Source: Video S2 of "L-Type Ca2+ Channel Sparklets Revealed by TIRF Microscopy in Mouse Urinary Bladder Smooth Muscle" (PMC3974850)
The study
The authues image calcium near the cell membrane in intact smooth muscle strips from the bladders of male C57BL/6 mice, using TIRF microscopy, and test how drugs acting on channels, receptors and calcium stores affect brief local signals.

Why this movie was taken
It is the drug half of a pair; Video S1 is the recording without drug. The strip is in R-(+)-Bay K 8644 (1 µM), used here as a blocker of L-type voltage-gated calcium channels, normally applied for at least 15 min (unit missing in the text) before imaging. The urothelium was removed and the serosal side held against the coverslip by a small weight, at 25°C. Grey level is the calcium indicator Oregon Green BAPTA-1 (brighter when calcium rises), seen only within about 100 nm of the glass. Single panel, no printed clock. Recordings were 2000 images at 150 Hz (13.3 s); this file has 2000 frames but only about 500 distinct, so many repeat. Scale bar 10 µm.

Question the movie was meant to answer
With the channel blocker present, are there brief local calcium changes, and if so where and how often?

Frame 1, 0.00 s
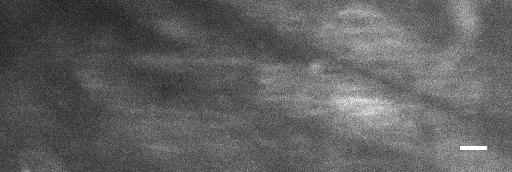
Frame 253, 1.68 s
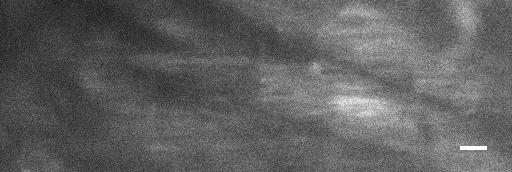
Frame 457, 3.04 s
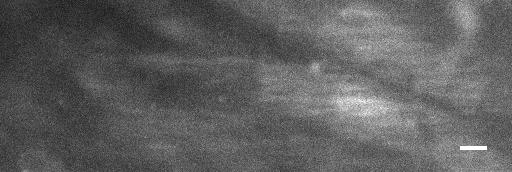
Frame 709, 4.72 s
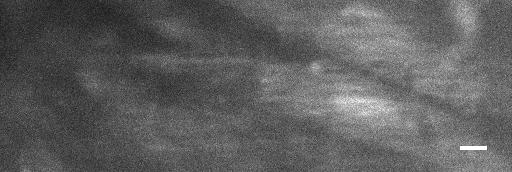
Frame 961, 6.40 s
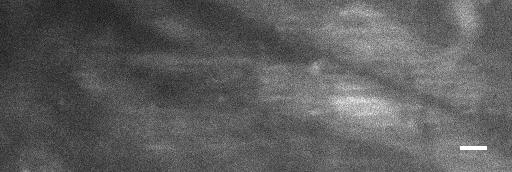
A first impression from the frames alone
Local calcium rises persist at several sites despite the L-type blocker. The notes record about 20 local rises of mostly 5-8% in 13.3 s, although R-(+)-Bay K 8644 should remove L-type openings. Several return to the same places, which favours real sources over random noise. Store release, P2X1 entry or incomplete block could each explain them. The notes also count fewer and weaker peaks than in Video S1, so the block may be partial, or a second source may be uncovered once the L-type share is reduced. The rises are too weak to see by eye in the contact sheets and rest on measured traces.

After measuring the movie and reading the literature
Calcium flashes persist in blocker-treated bladder muscle
In the one blocker-treated field available, 36 to 59 local calcium flashes in 13 seconds stand clear of noise, about half to a third as many as in the same field before the drug (fewer still among the strongest), as the paper already reports; what causes the remaining ones is untested.

What cannot be tested comes first. There is one blocker movie, one field, no second blocker and no no-drug time control, so the source of the remaining events is open.

That they are real is shown. Video S2 has 26 peaks above six noise units and its inverted copy none; a second detector finds 59 events against 1. Frames do not repeat and drift is under 0.05 pixel. The averaged event is a small spot that rises faster than it falls. The first reader's 20 is an undercount.

Repetition is less uniform than the reader wrote. In the strict list of 40 it does not exceed local density. In the longer list 30 of 59 events recur within 3 um, against 11 by jitter. Two sites repeat plainly in traces.

Video S1 is the same field before drug. The files were saved with different black levels, which makes S2 events look weaker than they are: corrected medians are 6.8% and about 7.3%. A small difference in amplitude and area may remain. The number falls in every noise-matched count, by 1.9 to 3.5-fold, and by 4 to 6-fold among events above 8% in the right half, so this pair does not contradict the published 6-fold mean. Because S2 is also about 31% dimmer, run-down may contribute.

The survivors keep the control width, and 33 of 59 lie near a control event against 22 by jitter; 26 do not. Partial suppression of the same events is the simplest reading, at about 0.6, and it is inferred. Store release may supply a few, such as frame 357, yet the paper sees events in blocker plus CPA. P2X1 entry was tested only without the blocker and came out at P = 0.0507.

One site, y128 x477, bursts five times in drug and never reaches 5% in control; the cell across the gap keeps its rate. Both were chosen after looking, and some single-frame maps are weak, so spontaneous switching explains them equally well.

The paper reports the main point: the S2 legend, Fig 4C-D and Table S1. Figs 2, 3, 6 and 7 were also viewed; Figs 1 and 5 do not show this drug. What is left is technical: a display mismatch between the paired files and a probable unit error in the printed rates. The finding is ordinary and already in print.

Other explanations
1. Noise, compression, drift or flicker: rejected for the population (26 v 0; 59 v 1; drift; focal asymmetric average). About 0.01.
2. Store release. For: 1 event of 40 (frame 357) covers about 200 um2, larger than the paper's sparklets; slow, double-peaked bursts at y128 x477. Against: widths match control; CPA did not change overall rate, and events remain in Bay K plus CPA at 0.15 Hz/mm2. As main source about 0.15. Not tested on Bay K alone.
3. P2X1 or other entry. For: the paper cites small spontaneous depolarizations as largely purinergic; alpha,beta-meATP lowered the rate with P = 0.0507. Against: not significant, and never tested on top of Bay K. About 0.12.
4. Poor drug access under the pressed surface: the authors invoke trapped solution for residual events in 0 Ca2+. A form of the best explanation; not separable here.
5. Run-down rather than drug explains the fall: not excluded without a time control; does not bear on persistence.
6. T-type or dihydropyridine-insensitive current: nothing in the movie for or against; about 0.05.

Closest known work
PMC3974850 (source; opened): nearest; same movie and the same result, fewer sparklets with unchanged amplitude under R-(+)-Bay K 8644. Left over here: the inverted-movie control, the offset correction, and one drug-active site seen once.
PMC5383720 (passages opened): about 20% of arterial calcium-channel current resists nifedipine in 10 mM barium, none in 2 mM calcium; other tissue, drug and method.
PMC13134435 (passages opened): review; mouse urethral waves persist in nifedipine by store release and store-operated entry; whole-cell waves, not local events in bladder.
PMC8607693 (passages opened): review; persistent clustered L-type sparklets in arterial muscle; no bladder blocker data in the passages.
PMC2075382 not available. Purinergic elementary transients in bladder: a lead from memory, not found by search.

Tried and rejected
Raw dF/F comparison of S1 and S2: black level differs by about 45 grey levels. Fixed dF/F over the whole field: many inverted events in dark left areas. My earlier statement that this pair falls less than the published mean: withdrawn, because the fold depends on threshold (1.9 to 3.5 by noise units, 4 to 6 above 8% dF/F on the right), which includes the published 6-fold. Strict-list repetition: negative. Site y97 x354: not clearly repeating. Motion at y128 x477: averaged map has no strong negative lobe (minimum -1.3%), but frame 1429 alone is less clean. The S1 counts at the lowest thresholds include some false events (9 inverted of 154), and a check used one noise-matching draw.

